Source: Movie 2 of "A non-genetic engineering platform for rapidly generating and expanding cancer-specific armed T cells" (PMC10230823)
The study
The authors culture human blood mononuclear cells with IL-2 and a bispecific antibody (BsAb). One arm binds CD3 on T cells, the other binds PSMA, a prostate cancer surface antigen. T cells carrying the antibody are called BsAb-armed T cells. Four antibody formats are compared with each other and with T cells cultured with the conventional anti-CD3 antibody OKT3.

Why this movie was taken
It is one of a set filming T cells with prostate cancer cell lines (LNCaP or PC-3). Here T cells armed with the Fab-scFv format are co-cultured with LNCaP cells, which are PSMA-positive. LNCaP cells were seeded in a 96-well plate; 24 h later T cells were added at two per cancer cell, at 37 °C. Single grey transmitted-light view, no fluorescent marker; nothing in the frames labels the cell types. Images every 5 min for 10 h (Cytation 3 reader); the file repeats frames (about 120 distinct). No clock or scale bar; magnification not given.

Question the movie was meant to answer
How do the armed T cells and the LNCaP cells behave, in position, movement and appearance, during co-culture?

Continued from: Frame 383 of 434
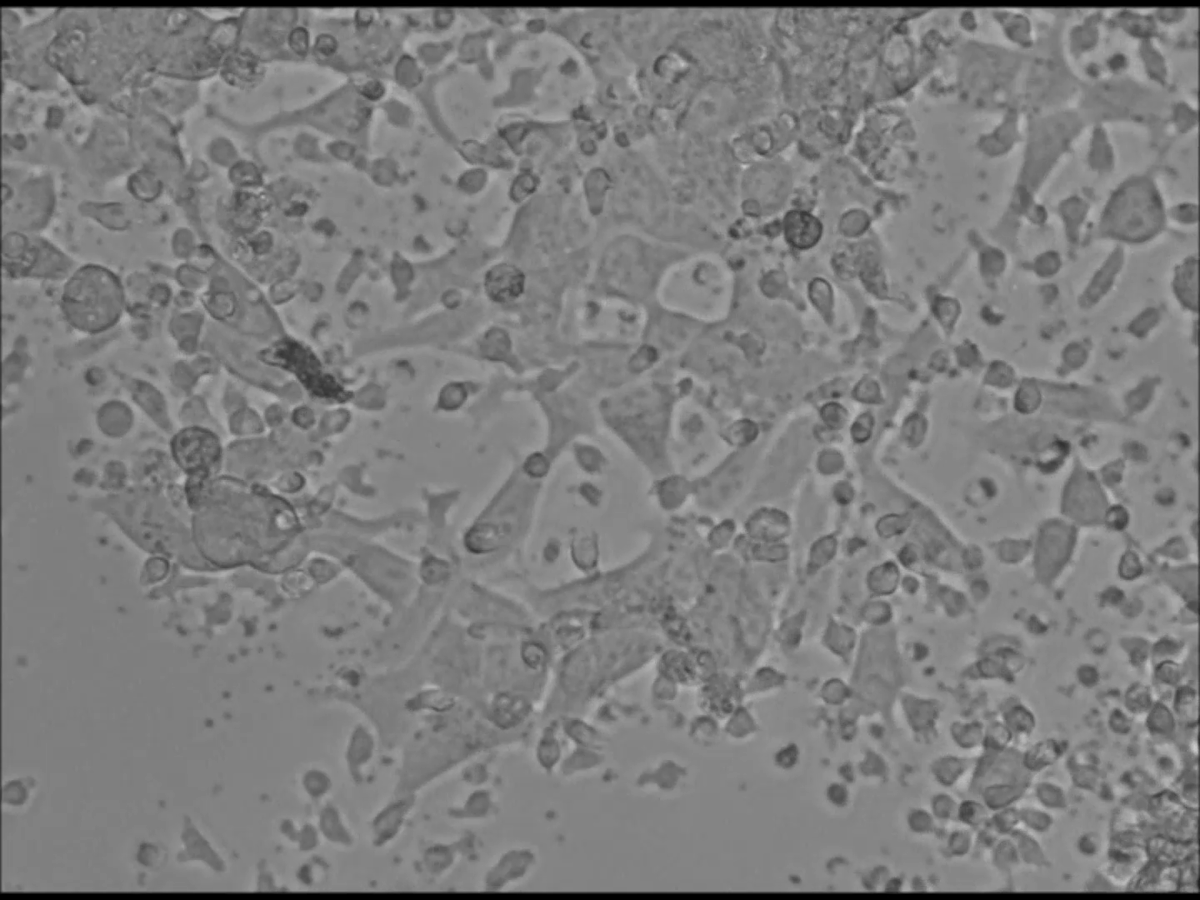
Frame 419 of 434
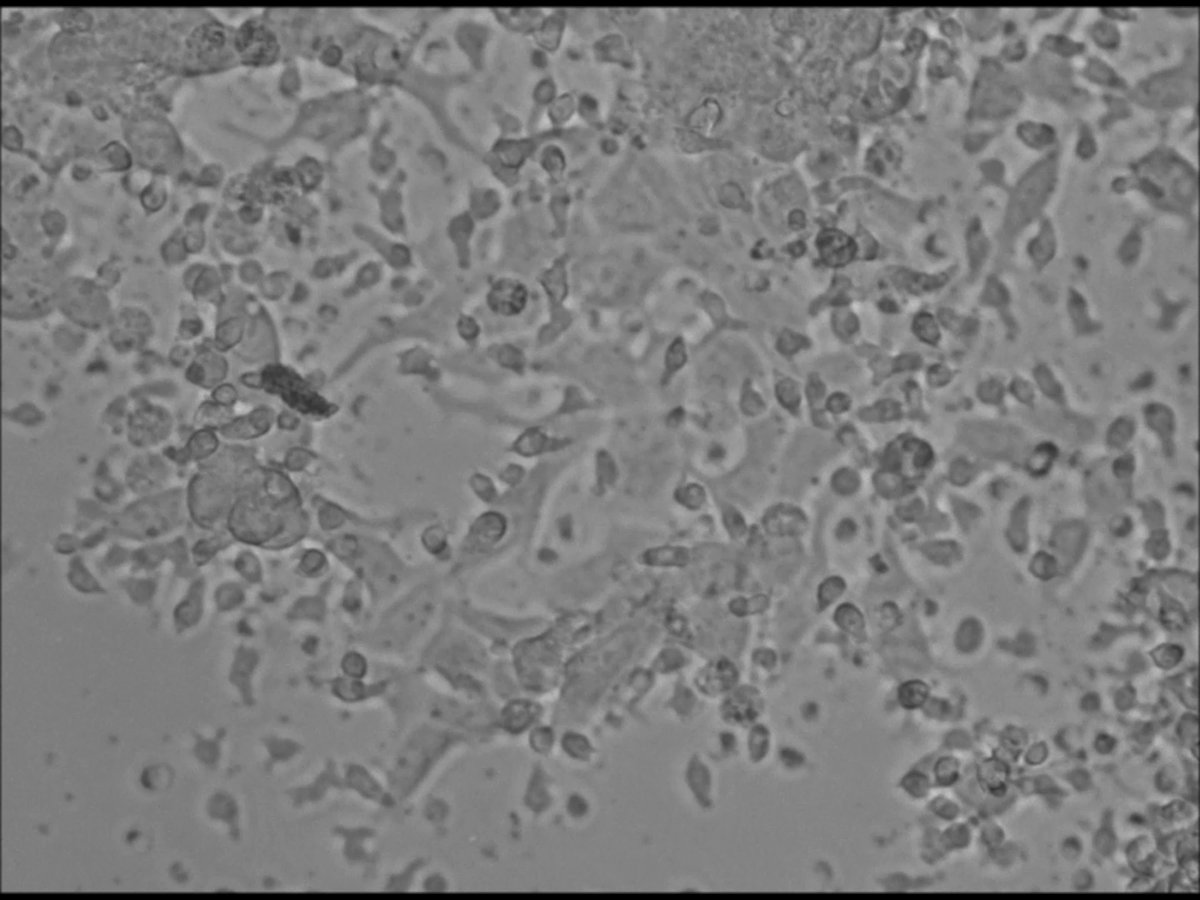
Over roughly 50 minutes, one LNCaP cell goes through the most apoptosis-like sequence yet, while another divides and most neighbours hold. At the right, a long, tapered cell bordering the central sheet stays spread at first, then retracts over about 25 minutes into a broad, flat body. Within the next 10 minutes or so it becomes round and knobbly, without any sign of splitting, then ends as a smaller, darker, lobed mass. Lost adhesion, blebbing and condensation in that order suggest caspase-driven death. Probable T cells press around it throughout, so granzyme delivery is plausible, though no synapse is resolved. A focus shift darkens the last image, but the blebbing came before it.

At the left edge, the smooth sphere instead stretches and becomes two round cells after about 35-40 minutes, and both then flatten, a completed division next to lingering debris. The dark sphere above the lower clump gives way late to pale, granular bodies, suggesting break-up, and two large rounded cells now dominate that clump. Probable T cells become denser on the right, many still tapered and crawling.

One of the gaps in the central sheet closes early and the other fades late, so I overstated the sheet's loss of continuity: surviving cells can still spread.

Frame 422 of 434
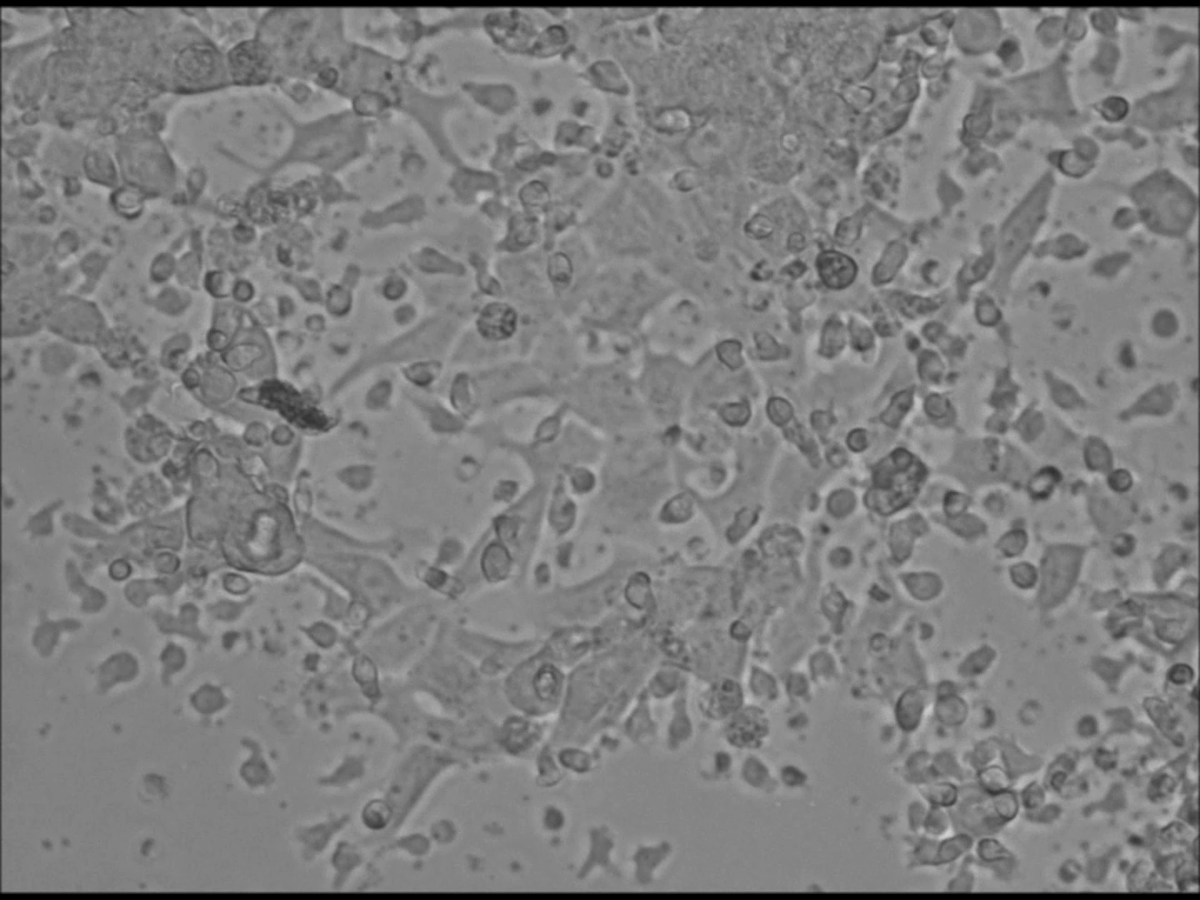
Over about five minutes, probable T cells reshuffle while the LNCaP cells largely hold, so many T cell contacts are still brief scans. At the right, the dark elongated body lying across a polygonal LNCaP cell is gone and that cell stays spread, with a small cell still at its edge. Near it, a small cell that overlapped a flat LNCaP cell no longer does, and the flat cell has become angular and anchored.

The lobed mass I read as apoptotic now looks broader, angular and full of vesicles. Blebs and vacuoles in a dying cell would fit, but it has not shrunk further, so caspase-driven death is less secure. Sharper focus also exaggerates its internal detail.

In the lower left clump, the two large spheres give way to one broader, angular outline with a clear, irregular area inside. One may be re-spreading while the other forms a vacuole or blister. The dark, vacuolated sphere and other granular bodies persist, suggesting remains are cleared slowly, if at all.

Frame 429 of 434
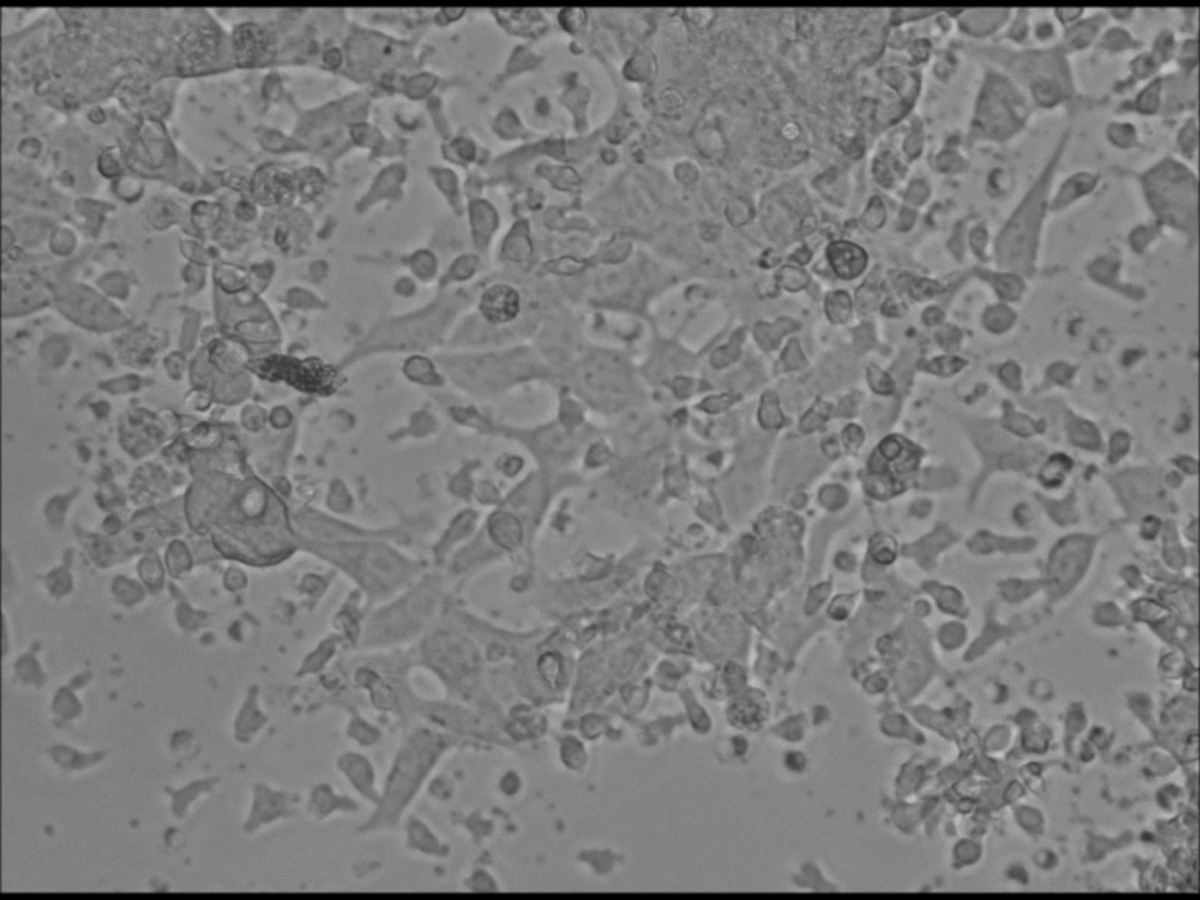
Over about 10 minutes, LNCaP cells next to obvious casualties are still reshaping, so injury stays local even with T cells crowding around. At the right, the flat cell beside the vesicle-filled mass becomes sharply angular within about five minutes, then extends a long downward process, which needs working actin and adhesions. The mass itself narrows a little and shows a distinct round vacuole at its top. This renewed shrinkage again favours a dying cell, but does not separate apoptosis from lysis.

In the lower left clump, the broad cell keeps its outline while its clear area shrinks to a small oval, so a closing vacuole or blister is more likely than progressive swelling. The polygonal cell at the right becomes more oval, perhaps starting to retract.

Probable T cells mostly change place and shape between images. The one at the lower spindle cell's tip is gone, and that cell remains spread, another contact without visible harm. The dark vacuolated and granular spheres persist uncleared.

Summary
T cells carrying the Fab-scFv antibody can, in principle, link CD3 to PSMA on LNCaP cells, triggering killing without normal peptide-MHC recognition. The movie shows only the outward behaviour; I assign cell types by form.

At the start, LNCaP cells are mostly spread in sheets and clumps, while the small, probable T cells are largely round and dispersed. Over the first hours more T cells become tapered and crawl, and by the end there are about a third more small cells in the same area.

The main LNCaP event is division. At least a dozen cells round up, stay spherical for about 20-40 minutes, split in two, and in most cases re-spread, often with T cells touching them. In other work, human cells round as mitosis begins and re-spread after dividing (PMC3763371). Death is sparse: the two daughters of the first division collapse at about 1.3 h and fragment at 5 h, a dark body in the lower left clump breaks up between about 7 and 9.5 h, and one right-hand cell retracts, blebs and condenses at 9.4-9.7 h. Debris persists, but most of the layer is still attached at the end.

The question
This movie answers the question partly. T cells go from dispersed and mostly round (frame 1) to more often polarised and crawling, mixing brief scans with longer contacts, and never all stop (frames 178, 289 and 429). LNCaP cells stay anchored, remodel and divide (frames 109, 145, 178, 246, 289 and 408); a few die (frames 55-70, 214-221 and 408-419).

It does not show that armed T cells caused these deaths: no synapse or death marker is visible. Efficient killing is not apparent. In the paper's scFv-Fab and scFv-scFv movies with LNCaP, most of the layer detaches into clumps within the same 10 h. The contrast needs care, because one field is shown per format. Also, in the file listed as unarmed T cells with LNCaP the cancer cells look like those of a PC-3 file, and the file listed as T cells with PC-3 looks like the LNCaP set. I therefore have no secure control, and file labels, perhaps including this one, should be checked.

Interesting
1. LNCaP cells divide despite T cell contact. The antibody may be weakly active here, T cells may not yet be primed, or contacts may be too brief; sublethal hits that decay within about an hour are known for other tumour cells (PMC8410835). I am confident of the divisions, unsure why killing is low. Calcium and DNA dyes in LNCaP, with armed and unarmed T cells side by side, would test it.

2. The first dividing cell's daughters both collapse about 25 minutes after splitting, unlike nearly all later ones. T cell attack at mitotic exit or a faulty division could explain it. I am fairly sure of the sequence, not the cause. Perforin-deficient T cells and an LNCaP-only control would separate them.

3. Granular bodies persist for hours, including a speckled one on a spread cell of the central sheet. Poor clearance or engulfment by LNCaP cells is plausible, and some may be living phagocytes. I am moderately sure of persistence and unsure of identity. Annexin V, a viability dye and CD14 staining would help.

